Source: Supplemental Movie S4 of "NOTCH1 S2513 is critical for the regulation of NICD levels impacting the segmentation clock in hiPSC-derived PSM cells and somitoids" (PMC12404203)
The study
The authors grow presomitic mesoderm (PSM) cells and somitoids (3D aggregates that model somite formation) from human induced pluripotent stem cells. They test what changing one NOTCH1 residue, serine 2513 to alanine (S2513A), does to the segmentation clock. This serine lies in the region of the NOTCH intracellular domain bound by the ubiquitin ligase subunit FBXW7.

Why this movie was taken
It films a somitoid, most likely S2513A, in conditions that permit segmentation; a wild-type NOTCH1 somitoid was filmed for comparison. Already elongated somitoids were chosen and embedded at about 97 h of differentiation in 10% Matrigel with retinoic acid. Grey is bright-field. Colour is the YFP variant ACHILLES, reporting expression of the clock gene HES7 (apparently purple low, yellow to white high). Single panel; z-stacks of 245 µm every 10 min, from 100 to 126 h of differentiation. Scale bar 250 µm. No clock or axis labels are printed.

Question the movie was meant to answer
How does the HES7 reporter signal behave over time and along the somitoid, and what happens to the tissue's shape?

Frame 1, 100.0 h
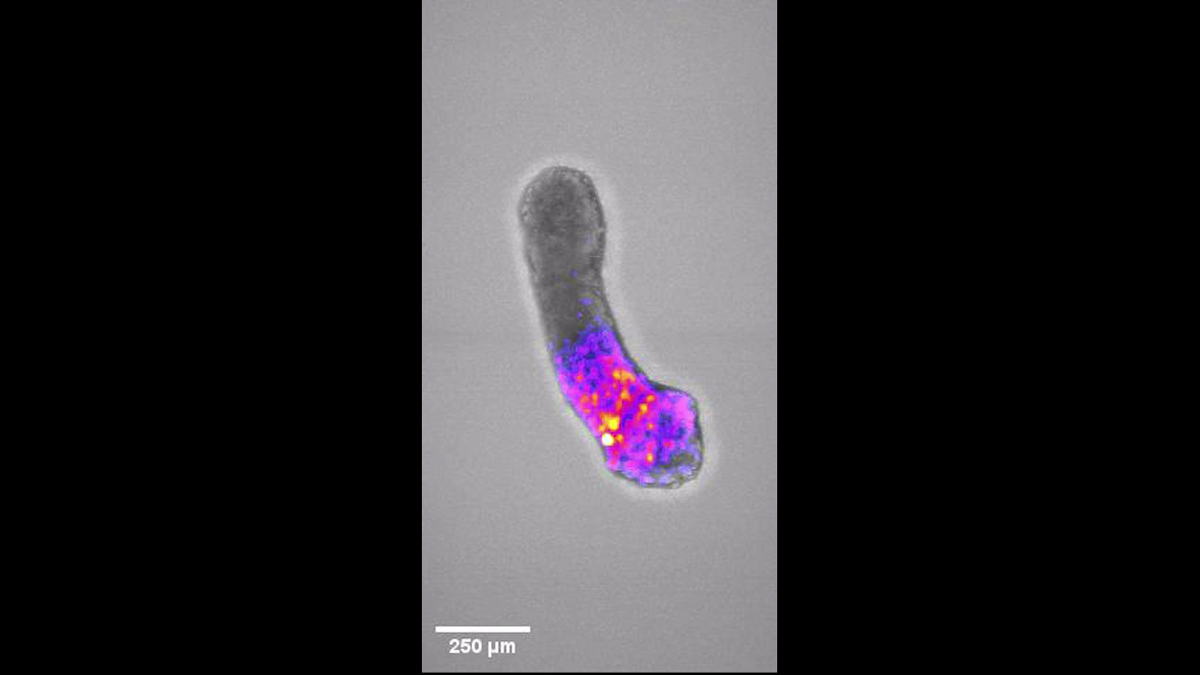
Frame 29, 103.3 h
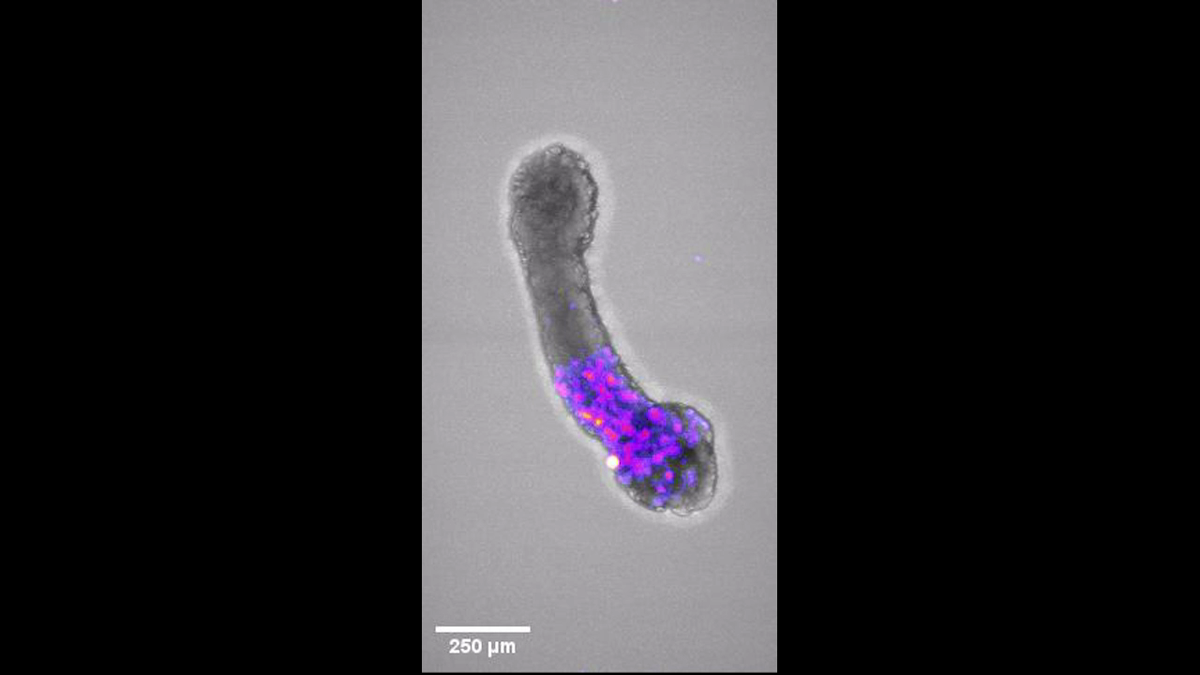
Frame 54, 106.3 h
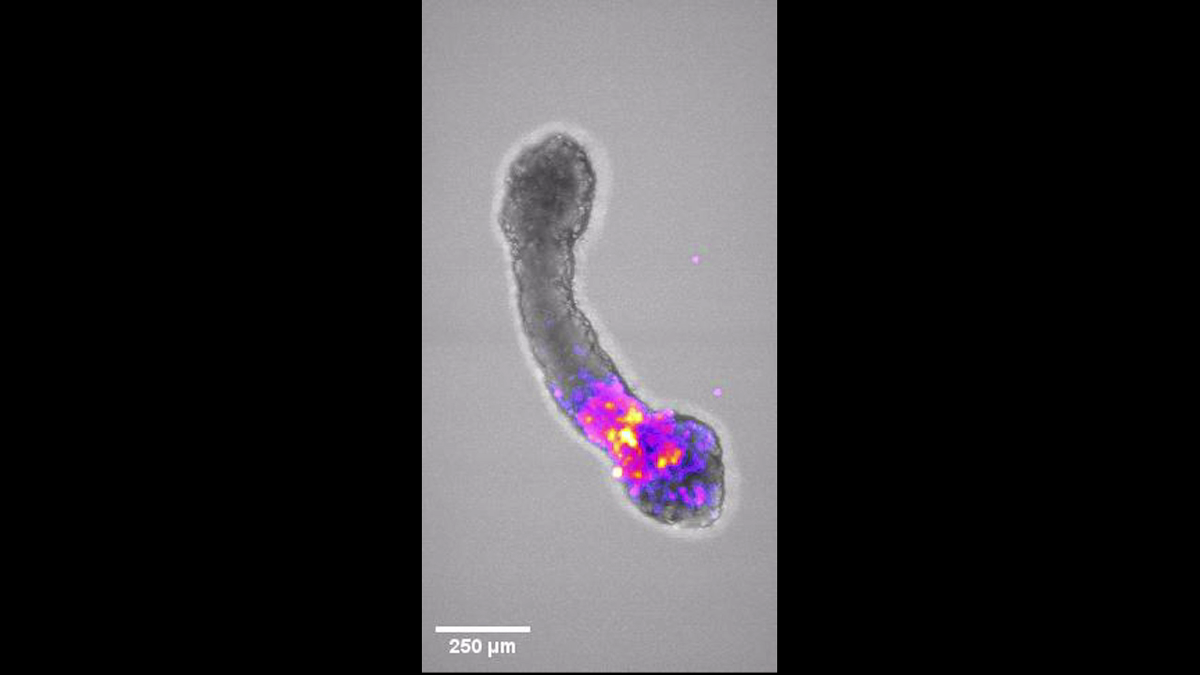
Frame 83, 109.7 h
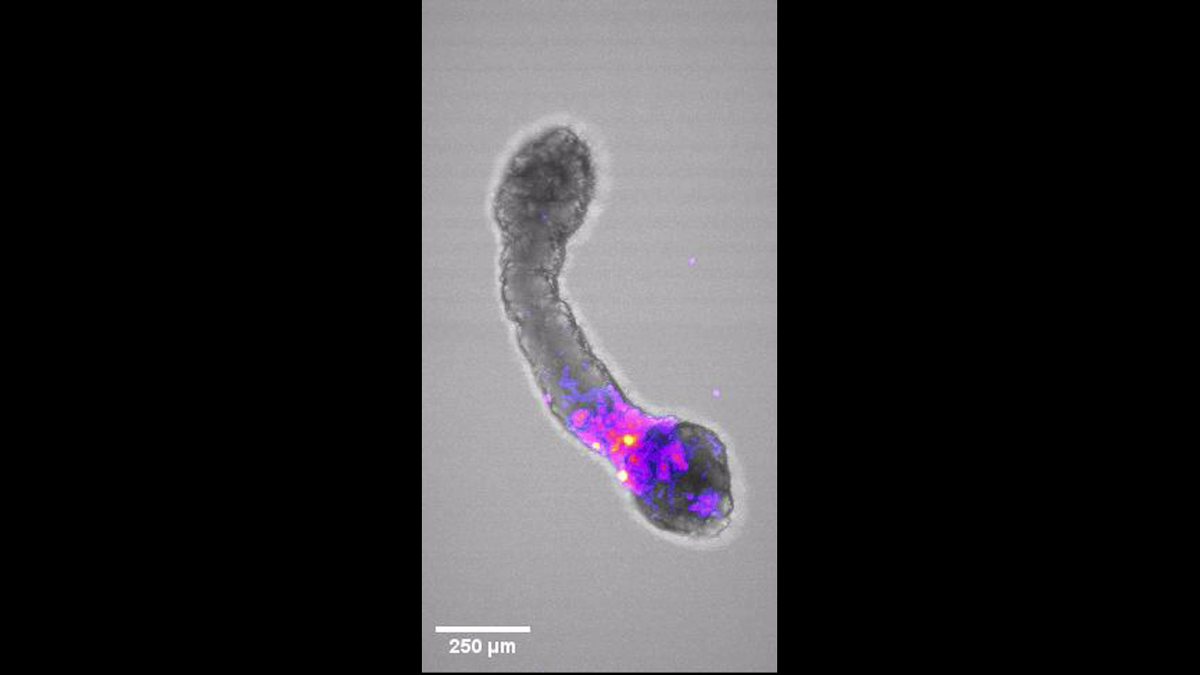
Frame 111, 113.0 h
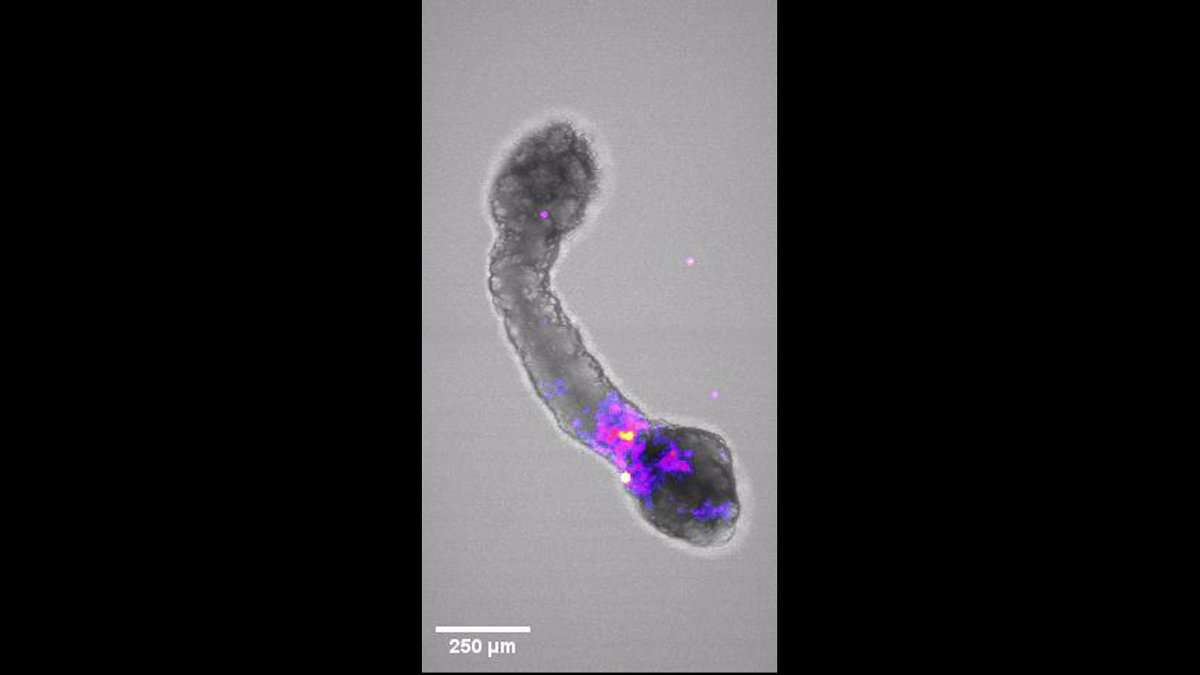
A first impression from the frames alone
The tail tip seems to lead the neck in every visible pulse, so a shallow headward phase gradient may be hidden in what the notes call in-place pulsing. Frames: in pulse 1 the distal bulb is bright at 100.0-100.7 h and already dim at 101.4-102.1 h, while the neck and shaft stay bright to 102.1 h. In pulse 2 the tip patch is bright by 105.2 h, the neck strongest at 105.9 h, and the shaft side still bright at 107.3 h when the bulb has dimmed. In pulse 3 the tip patch is brightest at 109.6 h, the neck nearer 110.4 h. In pulse 4 the patch is clearest at 114.1 h, the neck at 114.8 h. Each offset is small and near the sampling shown, but the sign repeats. Known: PSM phase waves run from tail to head. Inference: a wave may persist across a broken field of clock cells, meaning S2513A, if that is the genotype, spoils the field more than the phase order. Progressive loss of tip cells could also make each tip pulse end early.

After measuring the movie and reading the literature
Tail tip slightly early, but no smooth wave
In one mutant human somite organoid, a small patch at the tail tip tends to pulse 10-20 minutes before the neck, but the tissue between them is late in the same three pulses, so no smooth tail-to-head wave across the bulb was found; a headward lag is clear only from the neck into the shaft in the early pulses, as in the normal organoid.

The HES7 clock normally sweeps presomitic mesoderm from tail to head. The first reader suspected a faint sweep survives in an S2513A somitoid because the tail tip seemed to lead the neck in every pulse.

First, what went against it. A gradient across the bulb needs significant slopes: 0 of 4 pulses gave one. Raw tip timing is clearly early in 1 of 4 pulses; pulse 1 has almost no tip signal. The wild-type embedded somitoid shows no tip lead, 0 of 1. Replicates, raw stacks and cell tracks were unavailable.

I removed 67 repeated frames, leaving 155 time points about 10 min apart, and turned colour back into reporter level by position. After correcting for changing amplitude the tip leads by 0.31 h [0.17-0.45] over pulses 2-4, with the same sign in 3 of 3. In pulses 2 and 3 the raw lead comes from ending early; the half-rise matches the neck's, and simple fading can imitate part of this.

Tissue between tip and neck should be intermediate, yet mid-bulb is late in 3 of 4 pulses, by 0.15, 0.82 and 0.53 h. Measured by positive area, only the third pulse clearly shows it. Images show islands with dark gaps. That the islands lost coupling is inference.

A headward lag exists from the neck into the shaft: 4 of 4 pulses near the neck (1 of 4 by area), and 0.5-0.8 h at the front edge in pulses 1 and 2, after which it is lost or reversed. Wild type has the front-edge lag too, +0.38 h. Maturing cells slowing their clock, shown in zebrafish, is a plausible untested cause.

The wild-type bulb is uneven as well: its tip is late in 3 of 6 pulses by slope. I therefore cannot assign the mutant's disorder to S2513A.

The paper reports lost directionality in unembedded S2513A somitoids, spreading from the centre, and shows this somitoid in Fig. 7 and Fig. S10 without regional lags. Human somitoids elsewhere show posterior-first waves that later fade. What is left as new is the layout of lags inside one bulb, one to five frames in size, in a thresholded projection. It is a lead for more somitoids and tracked cells, not a finding.

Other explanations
A. A tip-to-head phase gradient survives in the broken field. For: tip, neck, shaft alone are in headward order in P2-P4 after normalisation. Against: mid-bulb late in 3 of 4 pulses, 0 of 4 significant slopes, raw tip lead clear of zero in 1 of 4, no lead in 1 of 1 WT. About 0.15.
B. Tip pulses end early through falling signal or loss of positive cells, with a display floor at 3. For: no early half-rise in P2-P3, early half-fall; simulated decay (time constant 3 h) gives a false 0.17 h lead without early rise. Against: the P3 patch is brighter than P2, and the lead survives envelope normalisation. Positive-cell loss was only partly tested (area trace). About 0.2.
C. Projection, darkening of the bulb, or cells moving through fixed regions. For: the bulb darkens and few islands stay visible. Against: nothing decisive; raw z-stacks needed. About 0.15.

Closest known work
Nearest: PMC12404203 (source, opened at passages): same movie; disturbed direction, centre outward, before embedding. Left as new: only the regional lags inside the embedded bulb, in one somitoid.
PMC9050736 (opened at wave passages): human somitoids; posterior HES7 precedes anterior on day 4; on day 6 waves less visible while oscillation stays clear. Same headward wave; no NOTCH1 mutant.
PMC11643631 (opened at passages): zebrafish waves come from slowing and arrest of maturing PSM cells; offers a cause for the neck-to-shaft lag; other species, no mutant.
PMC6607002 (opened at passages): S2513A abolishes NICD-FBXW7 binding in HEK293 cells; cites phase-shifted patterns when NICD is stabilised in explants; no tip-neck lag.

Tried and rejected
Done: repeat-frame removal; colour-map inversion; debris masking; raw centroid, half-rise, half-fall; envelope-normalised cross-correlation with three detrending widths; positive area; row shuffles; random patches; imposed-shift recovery; simulated decay. Rejected: negative lags at the anterior edge in later pulses (mutant and WT), read as a receding-edge window artefact, which is inference and not tested. WT pre-embedding rows nearest the tip (r 0.30-0.37) were not used, so its lag is read only from 62 um forward. My first draft said the WT bulb stays within about 0.1 h; that holds for the whole-record average but not pulse by pulse, so it is withdrawn. Not done: Hilbert phase, single-cell tracks, raw stacks, intensity per positive pixel as a timing trace, replicate mutant.

